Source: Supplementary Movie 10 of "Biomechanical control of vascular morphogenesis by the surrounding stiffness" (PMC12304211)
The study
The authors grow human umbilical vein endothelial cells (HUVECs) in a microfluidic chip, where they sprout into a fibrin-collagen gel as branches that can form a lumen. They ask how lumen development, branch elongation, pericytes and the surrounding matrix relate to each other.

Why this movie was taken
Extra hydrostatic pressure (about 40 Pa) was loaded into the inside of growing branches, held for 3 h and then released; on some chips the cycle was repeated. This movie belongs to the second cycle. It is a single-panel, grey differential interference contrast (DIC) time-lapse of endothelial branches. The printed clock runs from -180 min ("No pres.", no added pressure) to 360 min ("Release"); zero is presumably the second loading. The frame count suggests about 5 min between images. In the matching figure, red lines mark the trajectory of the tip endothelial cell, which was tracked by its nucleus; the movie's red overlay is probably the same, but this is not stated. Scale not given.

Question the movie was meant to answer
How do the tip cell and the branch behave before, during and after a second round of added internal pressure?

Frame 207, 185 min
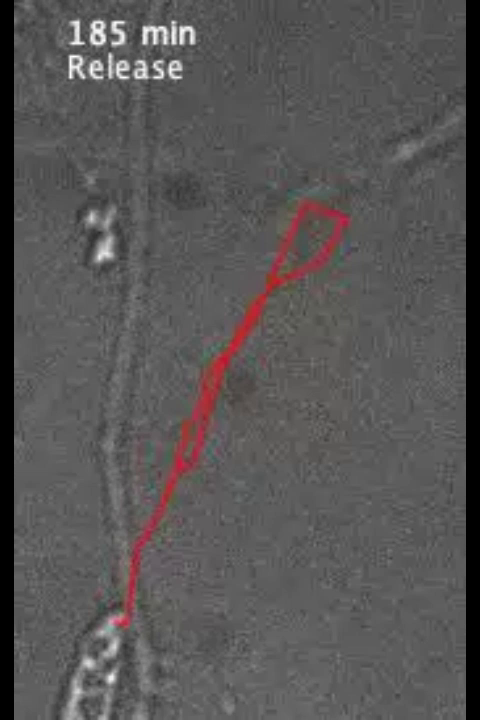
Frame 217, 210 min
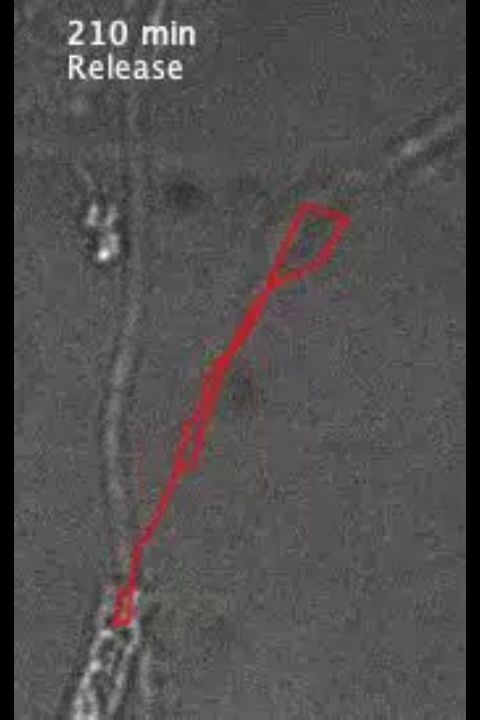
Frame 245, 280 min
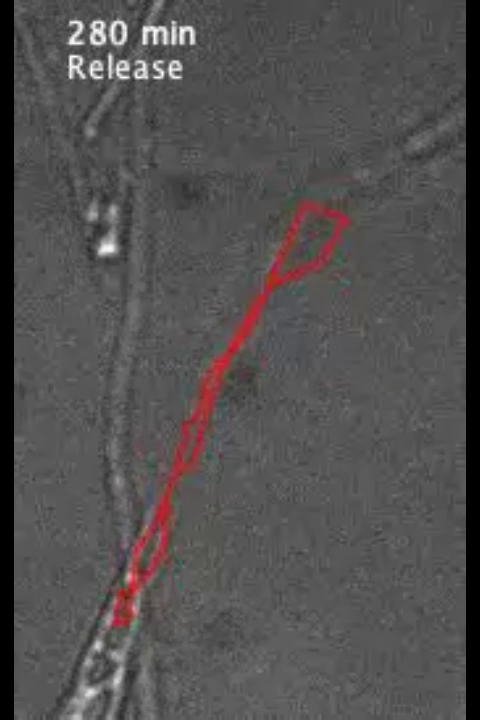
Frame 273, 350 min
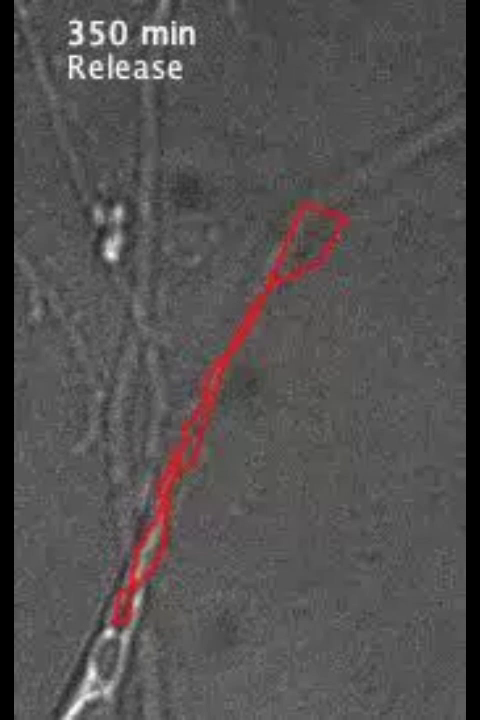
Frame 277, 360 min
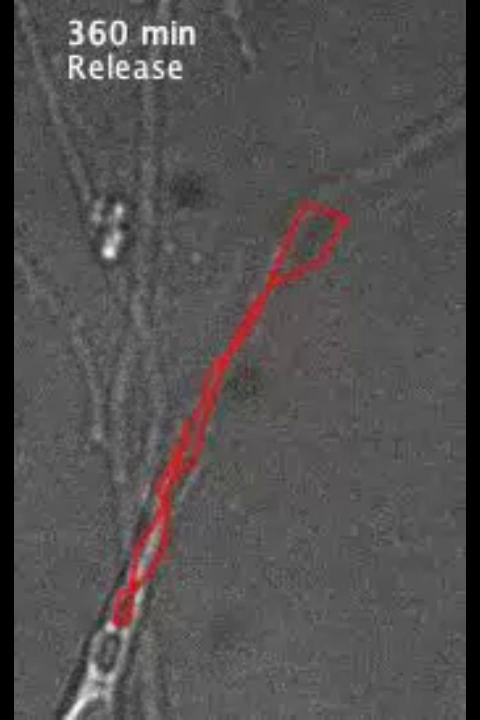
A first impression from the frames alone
After release the tip first probes off-route, then rejoins the path it abandoned hours earlier. Seen: a slender process emerges at an angle by 225 min and the trajectory follows it, then curves back onto the old route by 270 min and stays on it to 360 min. No remaining fibre is visible along the path beforehand. Known: vessel regrowth elsewhere can reuse basement-membrane sleeves, and migrating cells reuse proteolysed channels. Inference: failed probing followed by rejoining is better evidence for a path memory in the gel than straight regrowth would be, although the branch axis and an unseen retraction fibre could also guide it. It also means that recovery after release is not a fresh invasion, so its speed may owe something to the ready-made track.

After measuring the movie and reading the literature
Regrowing tip follows edge of its vacated channel
In one branch, after pressure release, the retracted tip sent a thin process forward along the edge of the channel the branch had just vacated, at most a couple of micrometres from the old wall, so the apparent detour and return is not good evidence that the gel remembers a path.

The decisive tests for path memory, a matrix label and a set of branches compared with a shaft-direction null, cannot be run on these movies. What follows concerns one branch, with one other branch for comparison.

This branch retracts by about 100 um under added pressure and re-elongates after release (Supplementary Fig. 7a). The reader saw the tip probe off its old route and then rejoin it. The process is real: by 225-230 min it leaves the right side of the tip, the red trace follows it, and the trace bends back to the earlier line by 270 min. Its largest distance from that line is about 5 um. The image does drift by several pixels, which my first check missed, but not by the 29 pixels of the loop.

The comparison line is the weak point. In this stretch the red line marks only the retreat of one tracked point; the outward recording begins above it. The branch itself had been tens of pixels wide. At 7 of 7 heights the new process lies within 8 pixels, about 1.5 um, of the branch's former right wall. Against my first reading, at 5 of those 7 heights it lies on the outer side, and correcting for drift could bring this to about 13 pixels, 2.3 um. So it follows the edge of the vacated channel; a small excursion into fresh gel remains possible. Either way it is a far smaller departure than the thin line suggests, and the return to that line carries little weight.

Guidance by the gel is untested. Extrapolating the shaft reaches a similar place, with wide scatter. Averaged frames before the process appears show no specific trace of a wall, although DIC could miss a sleeve. The tip ends well short of its former furthest point, so the curved upper route was never retraced.

In Movie 8 the tip also refills the lower course, making 2 of 2, but leaves the old upper course, and shows no probe-and-rejoin: 0 of 1. The no-pressure control, Movie 9 and Supplementary Fig. 6, never retracts.

The paper plots the trajectory and reports renewed forward movement in both cycles. The nearest paper I opened, PMC9098626, already reports protrusions and re-elongation on release in the same chip. Reuse of empty sleeves in vivo is known and disputed, and Col-IV near the tip is reduced without pericytes. What is left is ordinary regrowth near the branch's own axis. Channel guidance is possible, but nothing here favours it over orientation.

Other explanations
1) A true, small excursion outside the old channel (about 25%). For: 5 of 7 heights 1-8 px outside the wall peak, up to about 13 px after shift correction. Against: that is at most about 2.3 um, of the order of the wall's and process's own width.
2) Path memory through a sleeve or tunnel contributes to guidance (about 15%; not exclusive). For: lower course refilled in 2 of 2 branches. Against: shaft axis predicts a similar direction; vacated body spans about 65 deg of the field ahead (one pair of wall positions); no specific trace in averaged frames before the process (right wall 2-3 SD at many shifts; visible process 12-16 SD); Movie 8 leaves the upper route; Col-IV near the tip is reduced without pericytes. DIC could miss a thin sleeve.
3) Retraction fibre (about 10%): no visible trace; sub-resolution fibre not excluded.
4) Contact with the neighbouring process meeting the tip near x130,y560 (about 10-15%): it touches the apex, but the new process goes to its right.
5) Drift or tracking error makes the whole loop (<5%): drift of several px is real but the loop is 29 px and the process is visible in DIC.

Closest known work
PMC9098626 (opened at keyword passages), nearest: same group and chip; pressure-expanded branches shrink on release, extend protrusions and re-elongate. Same core event; route not addressed in the passages read. Left as new: only that the lower regrowth stays near the vacated course in 2 of 2 branches, which branch orientation may explain.
PMC6863948 (opened at keyword passages): corneal vessels after 30 days of inhibition do not mainly reuse empty sleeves; cites Mancuso et al. for reuse after 7 days in tumours. In vivo, over days to weeks, with Col-IV staining.
PMC8484481 (search opening only): collagen fibres guide capillary regrowth in zebrafish fin.
PMC1578604 (id tried for Mancuso et al. from memory): could not be opened.
My searches found no paper on hour-scale reoccupation of a pressure-vacated sprout channel in vitro.

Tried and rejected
My first reading, that the process never left the vacated channel, was too strong: a check puts it 1-8 px outside the wall peak at 5 of 7 heights. My first drift figure (no more than 0.4 px) was wrong: a check shows several px. Residual trace search: no position-specific signal (right wall 2-3 SD at many shifts); probe line reached 4.9-5.7 SD at -12 px, beside the red overlay and neighbouring process, so not interpretable. Automatic outermost-edge detection was noisy, also in Movie 8. Above y520 the process peak in a check is too faint to use. Shaft extrapolation varied from 7 to 24 deg. Frames are duplicated in pairs after a title card.

